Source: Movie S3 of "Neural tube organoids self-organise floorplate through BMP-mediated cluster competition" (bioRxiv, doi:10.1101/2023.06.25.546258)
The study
The authors grow neural tube organoids from single mouse embryonic stem cells in Matrigel, give a global retinoic acid pulse (250 nM, 18 h, from Day 2), and study how a floorplate (the ventral signalling centre of the neural tube) arises without a notochord. They also test signalling pathways, which are not perturbed in this movie.

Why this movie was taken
It is one example from live light-sheet imaging of a double-reporter line (R1 background). Green is FOXA2-Venus, a fusion at the endogenous locus reporting this floorplate transcription factor; magenta is H2A-mCherry from Rosa26, marking all nuclei. Single merged panel; maximum intensity z-projection of stacks with 3 µm steps, so depth is flattened. Imaging began on Day 3, 6 h after retinoic acid removal; stacks were taken every 15 min, covering Day 3-5. Some file frames appear to be repeats. No clock or scale bar is visible in the frames supplied. Objects at the frame edges are not identified.

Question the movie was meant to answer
How do the position, extent and brightness of FOXA2-Venus signal in one organoid change over time, if at all?

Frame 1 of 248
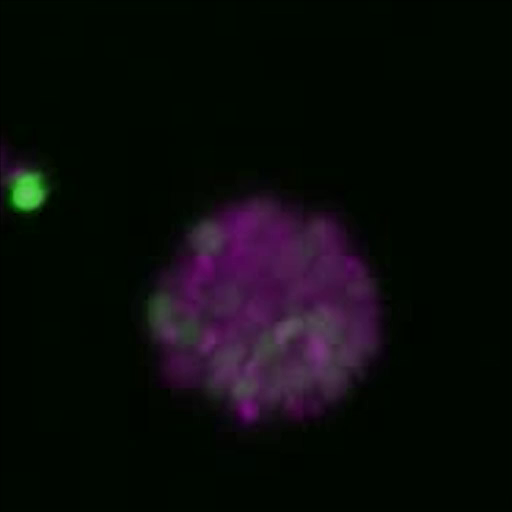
The organoid is a small ball of neuroepithelial progenitors grown clonally from one mouse embryonic stem cell. Such organoids usually form a polarised epithelium around a lumen, though this projection cannot confirm one here. In the embryo, Sonic hedgehog from the notochord induces FOXA2 in the overlying midline cells, which become floorplate and secrete Shh themselves. Here there is no notochord and every cell received the same retinoic acid pulse, so any localised floorplate must arise from interactions among the cells. FOXA2-Venus, made from the endogenous locus, reports which cells carry this transcription factor and roughly how much; H2A-mCherry marks all nuclei.

Six hours after retinoic acid removal, FOXA2 is already present, but weak and patchy. Dim Venus-positive cells are dispersed around the periphery, with a broader, faint group across one half, where the signal is about one and a half times that of the other half. The remaining tissue also lies above the surrounding background, either because most cells carry a trace of FOXA2 or because of autofluorescence. That suggests a widespread but unequal response to a uniform signal, probably through differences in cell state or local signalling, and no single compact domain has formed. The apparent bias toward one half is tentative, because the projection stacks cells from different depths. The very bright Venus object outside the organoid is unidentified, so I leave it out. The question is whether these scattered cells intensify, disappear or resolve into one pole.

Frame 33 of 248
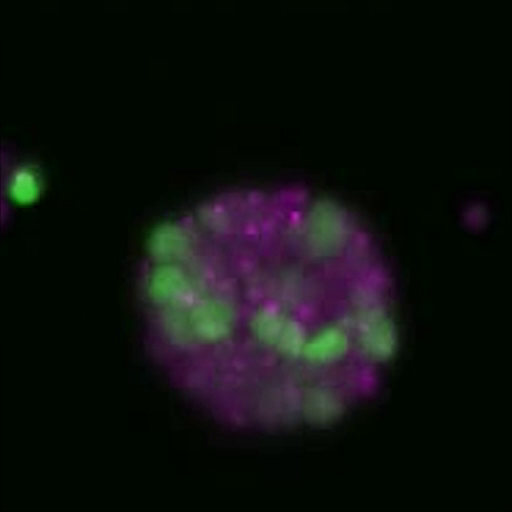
FOXA2 expression is becoming strongly unequal between cells: over about 6 h a subset has raised it well above the starting level, while many neighbours still show little beyond H2A-mCherry. The rise is gradual. Brighter cells stand out first on one flank, then on the opposite side, and now form a flank cluster, a short row across the projected middle and a few separate, dimmer cells. The broad faint group noted earlier has not brightened as a block: much of that half is still only weakly positive, but the bright row lies along its inner part, so the early bias predicted one site of strong expression and missed the flank cluster.

Retinoic acid is gone, so the cells are probably sustaining the rise themselves, perhaps through FOXA2 autoregulation and Shh feedback; inhibition between neighbours could explain the low cells, but that is a guess. Adjacent bright cells could reflect division, sorting or local induction, which this sampling and flattened depth cannot separate. The organoid has grown by about a third in projected area, and FOXA2 still occupies several foci rather than one pole.

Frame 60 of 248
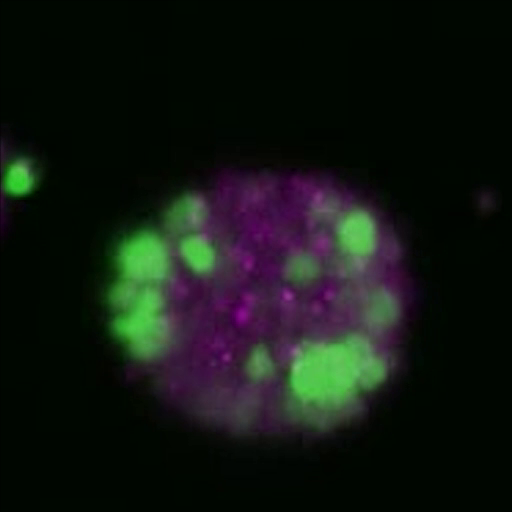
FOXA2-high cells are gathering into two separate clusters while their FOXA2 level keeps rising. The row that crossed the middle has broken up. Distinct bright cells first crowd together on the lower flank, then join into a compact mass, while the opposite flank's cells line up along the organoid's edge and close into a second block. The tissue between them is now mostly FOXA2-low, apart from a few dim cells, and some bright cells remain isolated.

Separate bright cells seem to close up before the mass forms, which favours movement or sorting, perhaps through differential adhesion, over purely local induction. Division and recruitment of neighbours could still contribute, and cells overlapping in projection may exaggerate the compactness. The rise in brightness fits continued FOXA2 self-activation or Shh feedback, neither of which is reported here.

The organoid has widened modestly, so growth alone does not explain the clustering. With two comparable clusters, no single pole has been chosen yet.

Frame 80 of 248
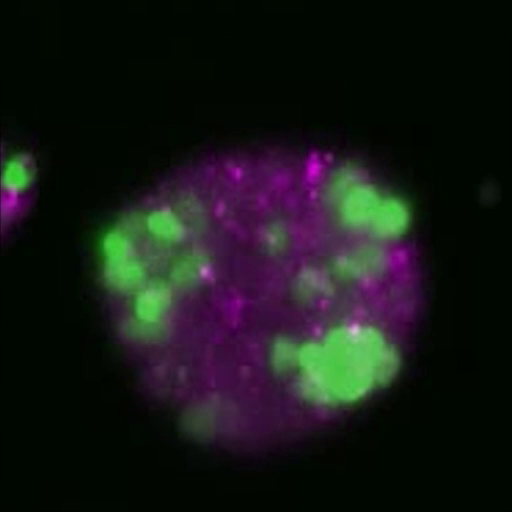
FOXA2-high cells are consolidating unevenly: one cluster stays compact and recruits, while its rival loosens. The lower-flank cluster remains the brightest mass, and the dim FOXA2 cell that lay apart from it now abuts its edge. The gap closed while that cell stayed visible as a separate body, which supports movement or tissue rearrangement over new induction in between.

The opposite flank's block has opened into several bright cells around a dimmer centre, so my earlier reading of it as a closed cluster was premature. Weaker adhesion there, or epithelial reshaping and rotation seen in projection, could explain this.

A third focus has also emerged: the lone bright cell on the upper flank became an elongated body, then a touching pair with a dimmer neighbour. Division is plausible, but a second cell could have come into view. The dim central cell fades, perhaps losing FOXA2 or moving deeper. Competition between foci is possible, but with three remaining, no single pole has been settled.

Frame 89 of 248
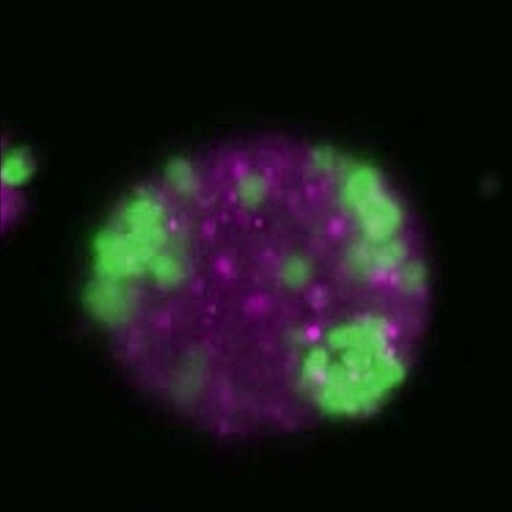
FOXA2-high cells keep rearranging within all three foci, and none is winning yet. The opposite flank's loose ring of cells draws together and brightens into a nearly continuous mass, so its earlier opening was a reversible shape change, not evidence of weak adhesion or a losing rival. Meanwhile the lower-flank cluster indents and then shows FOXA2-low gaps between bright bodies. Its cells may be reorganising within the epithelium, or a FOXA2-low cell or small cavity may lie between them; less overlap in projection would look similar.

The upper-flank pair aligns along the organoid's edge, and dimmer cells beneath it draw closer, extending that focus. Recruitment fits, though FOXA2 could also be rising in place.

Isolated central cells persist, one becoming rounder and brighter, so the earlier fading did not mean stable loss of FOXA2. A small body carrying both FOXA2-Venus and H2A near the lower cluster loses its Venus signal, possibly a dying cell.

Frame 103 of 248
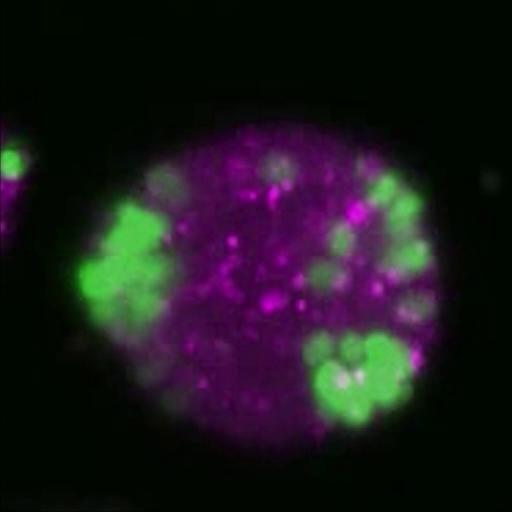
The upper-flank focus is breaking up while the other two hold, so FOXA2 is again concentrated mainly in two clusters. The upper focus first rounds into one compact mass, then within about an hour dims and separates into distinct cells along the organoid's edge, with another FOXA2-positive cell now lying further inside. Several edge cells soon look brighter again, so rotation or movement in depth explains the dip better than FOXA2 loss and resynthesis. Weaker cohesion or competition from the larger clusters could drive the dispersal, but the opposite flank's cluster opened and reclosed earlier, so this focus may recover.

That opposite cluster has filled in and gained about a fifth in total FOXA2-Venus, making it as strong as the lower one, and its dimmer outer cell is no longer distinct. Neither is yet dominant. The lower cluster briefly forms a ring around a bright H2A body carrying little FOXA2, which favours a nucleus or dying cell over an empty cavity. Two compact H2A spots later sit in its notch; division or nuclear fragments are both possible. Dimmer FOXA2 cells abut its inner edge, consistent with recruitment or local reshuffling.

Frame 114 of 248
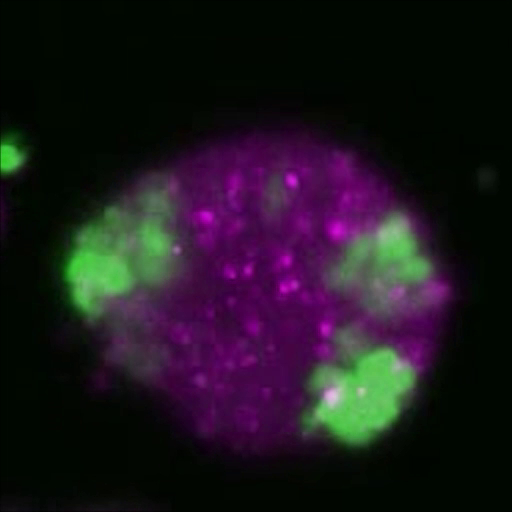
The upper-flank focus is reassembling, so its earlier break-up was temporary and three FOXA2 foci remain. Its two inner FOXA2-positive cells first meet end to end as an elongated pair, then move outward until they abut the edge cells, which have themselves drawn together. Because these cells stay visible throughout the approach, movement or tissue rearrangement explains the regrouping better than new FOXA2 induction. Selective adhesion between FOXA2-positive cells could drive it, but adhesion is not reported here.

The lower cluster closes its notch and stays brightest, although a dimmer cell on its inner side remains only loosely attached and fades, so not every neighbour is recruited. Compact H2A spots persist there, favouring nuclear fragments over one brief mitosis, if they are the same bodies.

The opposite cluster stays compact until late, then its inner half rapidly dims and separates while its outer cells stay bright. The organoid bulges on that flank, so reshaping or movement in depth is likelier than FOXA2 loss.

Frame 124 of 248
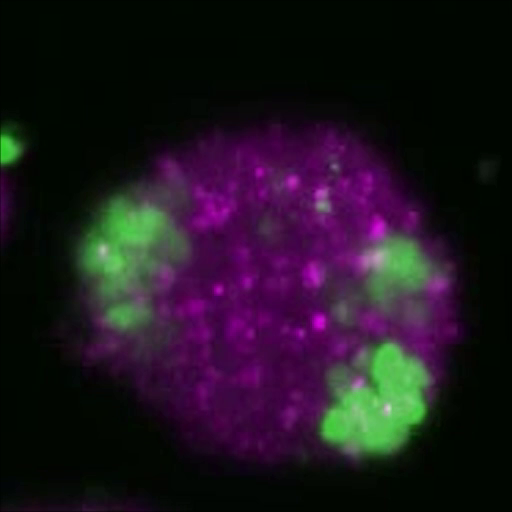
The two rival foci have begun to lose FOXA2 signal while the lower cluster gains, although all three persist and there is still no single pole. In about 2 h, summed FOXA2-Venus falls by roughly 15% on the opposite flank and 30% in the upper focus, while the lower cluster rises by about 10%. H2A-mCherry in the two dimming regions does not fall, so a general loss of signal with depth is not enough; FOXA2 decline or selective sinking of the positive cells are both possible.

The cells keep changing neighbours. The opposite flank's cluster first loosens into several distinct, rounded bright cells, then draws back together, leaving one lower cell only partly joined. Its inner part regains some signal, which supports reshaping, but the regrouped cluster ends dimmer and more blurred, so cells may lie deeper.

The upper-flank focus contracts from a fan into a smaller rounded mass at the organoid's edge as its inner arm fades from view; compaction and movement out of depth are both possible.

The lower cluster remains brightest, but its notch reopens, bordered by dimmer FOXA2 cells. The loosely attached dim cell separates and appears to drift toward the upper focus, so contact with a bright cluster did not secure recruitment or high FOXA2. A compact H2A body persists at the notch, more consistent with a condensed dying nucleus than brief mitosis, if it is the same body.

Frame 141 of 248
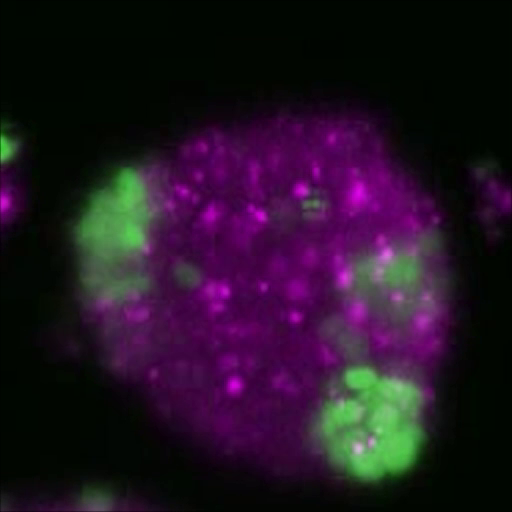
The balance among the FOXA2 foci is shifting: the lower cluster stays strong while both rivals lose signal, so it now holds more than half of the FOXA2-Venus in the three foci. Over about 3.5 h, signal falls by roughly a fifth on the opposite flank and a quarter in the upper focus, with H2A-mCherry there unchanged, which makes FOXA2 loss more plausible. The foci do not approach one another, so the rivals are not draining into the lower cluster by visible movement.

The upper focus blurs and dims, partly regains a core, then ends as one small, moderately FOXA2-positive centre in a faint haze. A faint FOXA2-positive bridge also spans the gap to the lower cluster. This could be dim cells moving between the foci or low-level induction, perhaps by Shh; no bright cell visibly crosses.

The lower cluster repeatedly opens clefts and closes them, ending as a rounded group of distinct cells, so its cells rearrange without dispersing. Compact H2A bodies lie within its outline, possibly dying nuclei engulfed by neighbours, though overlap in depth would look similar.

The opposite cluster loosens and dips, then its cells realign along the organoid's edge as a bright block with a dimmer tail; its brightest cells recover from the dip, but the cluster as a whole does not. One dim cell remains apart further inside.

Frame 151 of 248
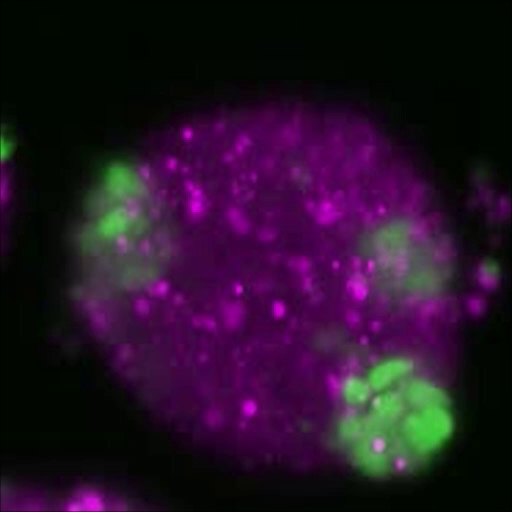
FOXA2 is becoming concentrated in the lower cluster as the other two foci weaken, the clearest asymmetry so far. In about 2 h, the opposite flank loses some 40% of its FOXA2-Venus: its bright block shrinks step by step to two distinct FOXA2-high cells in a broad, dim haze. H2A-mCherry in the same region keeps its level, with sharp H2A bodies against the haze. That fits real FOXA2 decline, perhaps under competition from the lower cluster, but FOXA2 cells lying deeper behind other nuclei would look similar. The upper focus loses its small core and stays diffuse, with only slight late brightening.

The lower cluster spreads slightly in projection while its cells rearrange: a cleft opens, becomes a partial ring, then gives way to separate rounded cells, as its outer side bulges beyond the organoid's former contour. Its brightest cells stay at the display ceiling, though fewer of them than before. Compact H2A bodies persist inside it, still consistent with dying nuclei.

The faint bridge thins to a dim patch without brightening, which weakens the case for induction there. The lone inner cell near the opposite cluster disappears from view, by joining, fading or sinking deeper.

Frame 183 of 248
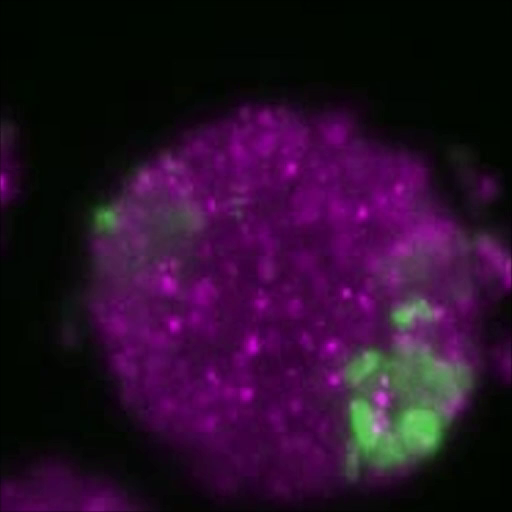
FOXA2 is now confined almost entirely to the lower cluster, which holds about 95% of the bright FOXA2-Venus after the rival foci fade over some 6 h. The opposite flank's last FOXA2-high cells dim into haze, leaving a faint inner patch and one small, compact Venus body at the edge, perhaps a surviving or dying cell. The upper focus becomes barely detectable. Both fade where they stand, with H2A-marked nuclei still there and no matching gain in the lower cluster, which makes FOXA2 loss likelier than migration into it, although deeper signal remains possible. Competition through a secreted inhibitor could explain it, but no such signal is reported.

The remaining cluster first widens, then loses about a quarter of its signal. Its cells open into a ring around a FOXA2-low centre holding compact H2A bodies, and that centre shows repeatedly for hours, so a small lumen with dying nuclei deserves weight. The ring then loosens as its upper outer part dims. A small FOXA2-positive body appears just above its upper edge, touches it and comes away again; later a second knob leaves that edge and lies beside it, making two irregular pieces. They may be escaping cells or fragments, and where the first came from is not clear. A lone inner cell also shows briefly on the other side of the organoid, then vanishes.

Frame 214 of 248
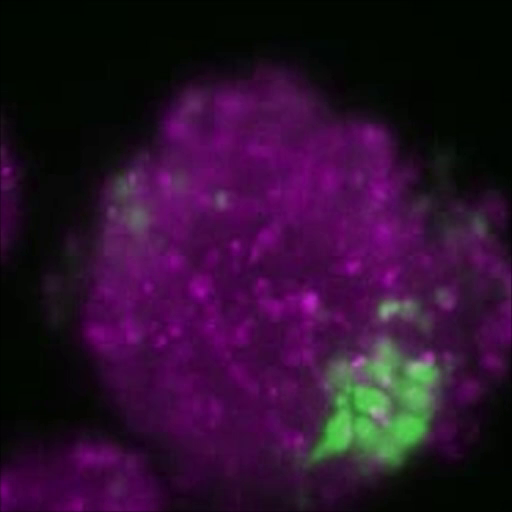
The organoid keeps a single dominant FOXA2 domain, and its rivals do not recover. On the opposite flank the compact edge body disappears early, leaving only faint, shifting patches while the organoid enlarges and bulges elsewhere. Persistence of one domain through this growth fits a self-sustaining FOXA2 state, perhaps maintained by local Shh, although Shh is not reported here.

The surviving cluster is still fluid. Its ring collapses into a dense, elongated mass that occupies less area, then opens into more distinct FOXA2-high bodies and spreads beyond its starting area, with H2A bodies in the clefts between them. That collapse weakens the case for a stable lumen. The larger number of bright bodies could reflect division, recruitment or less overlap in depth. One body at the inner margin separates partly, then tapers along the organoid's edge; because FOXA2 is nuclear, this suggests a stretched nucleus or overlapping nuclei, perhaps in a moving cell.

The detached pieces above briefly line up into a strand that touches the cluster's upper edge, then come apart again and scatter into smaller spots, some of which are still clearly FOXA2-positive at the end. Contact alone therefore did not bring them back, and they could be living cells that stay outside or slowly fading fragments.

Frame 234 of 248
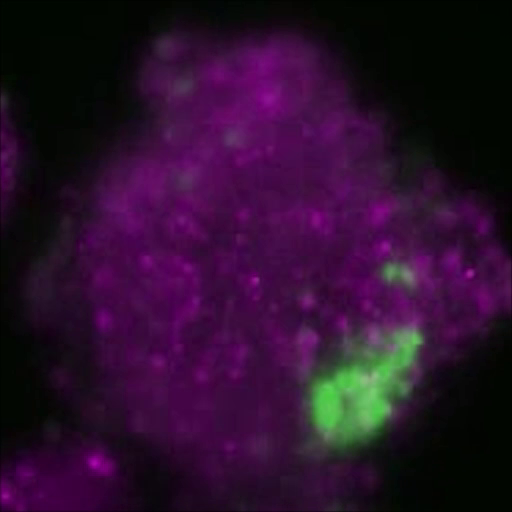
The single FOXA2 domain holds its place while its cells rearrange into a smaller, more continuous block. The separate FOXA2-high bodies first close into a ring around a FOXA2-low centre for about an hour, so the earlier ring was not a single passing shape, and a small cavity or a FOXA2-low cell could recur there. The ring then opens into a crescent along the organoid's outer margin as dimmer cells on the inner side fade from view. The crescent thickens into an elongated mass with one narrow arm. This could be cells packing into a curved epithelial patch, as a floorplate would, but the flattened depth cannot show their polarity. The tapered inner body shortens, projects again as a rounded lobe, then rejoins the mass, so its partial separation was not an escape and cohesion probably persists.

The detached FOXA2-positive pieces dim, then brighten again as a small pair, still apart from the cluster. Surviving cells shifting in depth fit that better than dying fragments.

Elsewhere the tissue bulges outward, and the faint opposite-flank patches shift with it without intensifying. No rival focus re-forms, consistent with a stable, self-maintained domain.

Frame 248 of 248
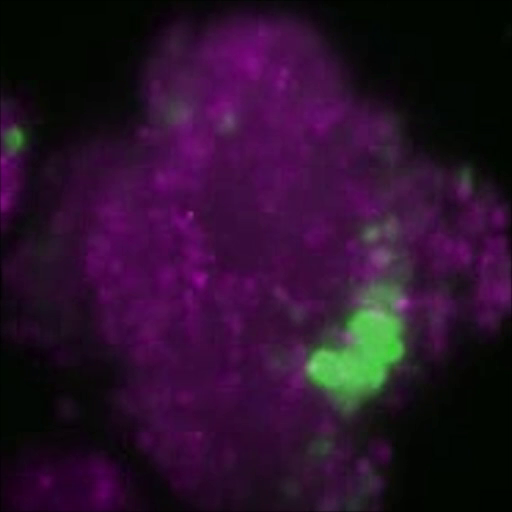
The organoid ends with one FOXA2-high domain that tightens without spreading. A cleft first divides its cells into two lobes, then a rounded body on the inner side nearly separates before being drawn back in. The cells finish as a compact, bent block about a sixth smaller in projected area than at the start of this interval, with much of it at the display ceiling, so differences between its cells are hidden. This open-and-close behaviour fits cohesive cells exchanging places, perhaps during epithelial packing, though some of the reduced area could be overlap in depth.

One detached FOXA2-positive cell appears between the other pieces and the domain, just before a narrow arm with a distinct tip reaches into that gap and shortens. It may have rejoined. The others stay apart and dim, and a faint FOXA2 zone beside the domain could be recruitment, low-level induction or deeper cells.

Over the movie, scattered weak expression became three strong foci, then one intense pole. Local gathering of bright cells built the foci, but two of them then faded in place rather than travelling to the third, which fits FOXA2 self-activation in the survivor and FOXA2 loss elsewhere. Shh, inhibitors and adhesion were not reported here.

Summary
A uniform retinoic acid pulse left neural progenitors with unequal FOXA2, and the tissue resolved this into one domain without a notochord. Every fifth frame is a repeat, so the 248 frames hold 198 time points, about 49 h at 15 min each. At the start, 6 h after retinoic acid removal, FOXA2-Venus was weak and widespread. By frame 80 (about 16 h), FOXA2-high cells had brightened and gathered into three foci. Visible cells closed gaps, favouring movement or tissue rearrangement, though induction in place also fits some of the rise. The two later losers peaked at about 17 and 20 h (frames 88 and 103), when the opposite cluster matched the lower one. They then fell to half at about 25 h (upper) and 28.5 h (opposite), and below a tenth by 33 to 35 h. They faded where they stood while their H2A-mCherry stayed level. By frame 183 (about 36 h) the lower cluster held some 95% of the bright signal. It stayed fluid, then ended as a compact, bent block, while the FOXA2-low tissue grew and bulged. In embryos, Shh feedback is thought to sustain floorplate; here, Shh, adhesion and inhibitors were not reported, so the mechanism is inferred.

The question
The movie answers this clearly for the overall pattern and partly for extent and brightness. FOXA2-Venus changed from weak, scattered expression (frame 1) to three bright foci (frames 80 to 114), then to one dominant domain at one side (frames 183 and 248), with a few dim cells elsewhere. The domain persisted where the lower cluster had formed. The foci did not converge, and the lower cluster gained far less signal than the others lost, so extinction of the two rivals explains the outcome better than sorting into one. Brightness rose strongly until about 11 h; after that the brightest cells sit at the display ceiling and cannot be ranked, although falls below it are readable. True volume, cell number and distance moved are uncertain because depth is flattened, and signal loss in the other foci could include movement deeper. One organoid cannot show how typical this is. Two companion movies also end with one main FOXA2 domain, and in one of them neighbouring bright patches merge instead.

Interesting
1. FOXA2-high foci faded gradually from about 20 h, after only a few hours at full strength, and the upper, smallest one went first. Competition through an inhibitor, or a minimum group size for self-maintenance, could explain this. I am fairly sure FOXA2 fell, because H2A-mCherry in the same regions did not, but unsure why. Three-dimensional tracking with photoconverted cells would separate FOXA2 loss from migration or death; ablating the dominant cluster would test whether rivals recover.

2. The surviving domain did not keep pace with the organoid. Its projected area rose by almost half between frame 80 and about 32 h, fluctuated, and ended slightly below its frame 80 size, while the organoid grew by about two thirds by frame 183. Its cells may divide slowly, as floorplate cells do in chick embryos, where FoxA2 restrains mTOR signalling and proliferation (PMC6773814), or recruitment may stop. Confidence is moderate, since packing and depth affect projected areas. EdU labelling and volumetric cell counts would test this.

3. Compact H2A bodies sat within the cluster, in a FOXA2-low centre that formed a ring repeatedly (about 31 to 37 h) and again at about 43 h. They could be dying nuclei, perhaps engulfed or shed into a small lumen. Confidence is low: division or overlap remains possible. Cleaved caspase-3, phospho-histone H3 and ZO-1 staining in confocal sections would distinguish these.

